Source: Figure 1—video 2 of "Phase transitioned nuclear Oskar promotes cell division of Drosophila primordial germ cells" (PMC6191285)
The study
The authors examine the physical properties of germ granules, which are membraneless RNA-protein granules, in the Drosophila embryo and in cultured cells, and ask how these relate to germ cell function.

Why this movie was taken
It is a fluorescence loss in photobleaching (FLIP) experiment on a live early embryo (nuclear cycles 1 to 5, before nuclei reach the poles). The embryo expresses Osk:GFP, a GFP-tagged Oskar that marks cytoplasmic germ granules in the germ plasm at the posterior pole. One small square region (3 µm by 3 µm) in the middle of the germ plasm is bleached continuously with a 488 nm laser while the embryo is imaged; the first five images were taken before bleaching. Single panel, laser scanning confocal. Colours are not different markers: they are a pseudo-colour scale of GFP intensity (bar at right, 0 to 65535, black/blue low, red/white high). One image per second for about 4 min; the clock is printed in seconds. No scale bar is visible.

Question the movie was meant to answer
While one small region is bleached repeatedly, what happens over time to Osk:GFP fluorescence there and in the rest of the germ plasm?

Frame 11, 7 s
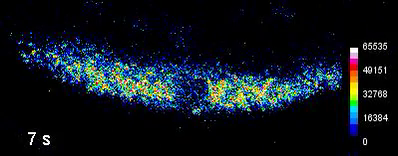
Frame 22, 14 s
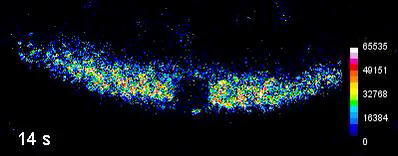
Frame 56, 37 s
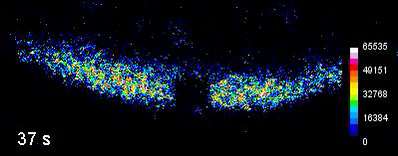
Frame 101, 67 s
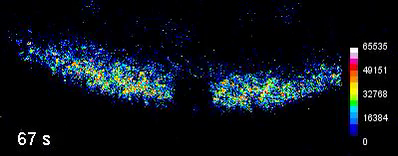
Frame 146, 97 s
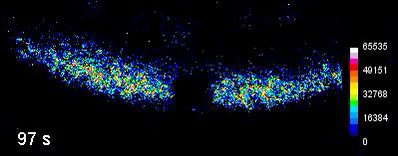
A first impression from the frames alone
Osk:GFP beside the square shows no locked fraction, and the farther band seems to catch up with a lag. Seen in the frames, with approximate values from the earlier notes: the first micrometre falls to about 1/2 (37 s), 1/3 (67 s), 1/4 (97 s), 1/6 (127 s), 1/8 (157 s) and 1/20 (239 s), with no plateau. The 1-2 µm band falls to about 0.8, 0.67, 0.53, 0.45 and 0.37 over the times to 157 s. If stray light alone bleached immobile Oskar, each position should decay at its own constant rate, so the ratio of log losses between two positions should stay constant. From these values the ratio drifts from about 3 at 37 s to about 2 at 157 s, as expected if depletion spreads outward through slow Oskar release and recapture. The caveat is real: stray light falling steeply within the first band would also make its average decay slow with time. The summary notes about 20% to 33% recovery in a minute for the companion FRAP spot. That looks like a mostly immobile protein, whereas nearly all Oskar next to the square eventually loses its signal here. Either most Oskar can be released over minutes, or stray bleaching dominates. The same data can be tested for which.

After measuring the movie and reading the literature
Stray bleaching alone could explain Oskar loss nearby
Oskar signal beside the bleached square keeps falling for four minutes without a clear delay farther away, and this movie cannot tell whether Oskar was released from its granules or simply bleached by stray light.

Oskar protein builds the germ granules at the rear of the fly embryo. The paper's FRAP finds about 44% of Osk:GFP swapping quickly and the rest staying put, and its FLIP is read as granules trading protein. The first reader suspected that nearly all Oskar beside the square is lost, with a delay farther out, and proposed testing exchange against stray light.

The decisive tests, a fixed embryo or switching the beam off, cannot be done with these files, and the fits do not settle the question. Stray light whose dose varies among molecules at one position, with no exchange at all, fits one Osk embryo as well as leak plus the 44% pool (chi2 490/394/786/649 against 547/451/777/776 over two flanks and two intensity scales). I therefore claim neither that exchange is shown nor that it is absent.

What is seen: progressive loss next to the square in 4 of 4 flanks, in one Osk and one Vasa embryo. It is shallower than the reader wrote: the Osk first micrometre ends at 0.17-0.21 in the display, not 0.05. Right-flank tissue slides about 0.33 µm away from the square, and the display exaggerates loss, ending box B near 0.31 where the paper plots about 0.55.

A lag appears in 0 of 4 flanks as averaged bands or Vasa strips, although isolated Osk strips exceed 1, and more do after a doubtful reference correction. The same fit did find lag in simulated slow exchange. Fast exchange of a smaller pool gives no lag, so this argues only against slow, nearly complete exchange. The falling ratio is weak early, absent in the right Vasa flank, and also produced by dose spread.

One FRAP embryo hints at leak. Just after one pulse, plasm 0.5-1.5 µm outside stands at 0.947 of distant plasm, lower than all 104 overlapping sham squares. Yet one sub-ring is weak, the 1.5-2 µm ring shows nothing, persistence is lost in noise, and the simple leak rate overpredicts four-minute loss. Leak is thus likely but inferred; its depth profile is untested.

The useful point is limited: the paper's control square outside the embryo cannot reveal stray dose beside the square. The diagnostic is published (PMC3557157), as is the bleach-profile warning (PMC5910415). Video 4's file duplicates video 3, and the Vasa FLIP sits in the file labelled video 5.

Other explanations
1. Leak plus exchange of the FRAP-mobile 44% pool (about 45%; the main alternative to stray light with dose spread and little exchange, about 30%). For: uses the paper's FRAP value; chi2 547/451/777/776. Against: not better than dose spread in 3 of 4; predicts exponents 0.93-1.13 beyond 1 µm, data mostly 0.76-0.90.

2. Most Oskar exchanges over minutes (about 15%). For: beats plain stray light in 3 of 4 fits (two that I left out earlier); the FRAP spot still creeps up at 59 s, so slow release beyond FRAP is not excluded and a fall below 56% does not alone prove stray light. Against: worse than dose spread in 4 of 4; simulated version has ratio 8 to 2 and exponents 1.1-1.4, not seen.

3. Plain stray light at one constant rate per position (about 3%). Against: Osk first-micrometre exponents 0.62-0.66 versus 0.96 simulated.

4. Exchange of only a 44% pool, no leak (about 2%). Against: worst in 4 of 4. Absence of lag is NOT evidence against it: with fast diffusion it gives exponents 0.34-0.92.

5. Drift and display artefact alone (about 5%). Explains excess depth; tracked loss remains in 4 of 4 flanks and the paper's plots show B falling most.

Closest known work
PMC3557157 (opened, passages) is nearest: simulated diffusion-limited FLIP slows near the bleached area and is delayed farther off, and gives constant rates when bleaching is limiting; this is the reader's test, in other proteins and cultured cells. Left as new: applying it to Osk:GFP and Vasa:GFP germ plasm, where no lag is found, and noting that dose spread also imitates the near-square slowing.
PMC6191285 (opened): source, same data in 3 µm boxes, read as exchange.
PMC5910415 (opened, passages): warns that assuming molecules outside the bleached region stay unbleached biases FRAP analysis; zebrafish and in vitro.
PMC9042795 (opened, passages): solid-like oskar mRNA granules in oocytes; different granule, no Oskar-protein FLIP.
PMC6268795, PMC9269098 (not opened): listing only.

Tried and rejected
My own earlier conclusion that leak plus exchange is preferred: removed after the dose-spread fit. My earlier statement that the FRAP halo predicts the sustained FLIP rate: removed, it overpredicts. First colour decoder (chroma-blur error). Fixed-coordinate strips on the drifting right flank. Reference-corrected lag, because the far reference is noisy and saturating. Single halo rings, because three and then 104 sham squares scatter by about 3%. Lag test positive control: simulated slow exchange returned exponents 1.1-1.4. Dose spread is a fitted gamma distribution; its physical cause is untested.

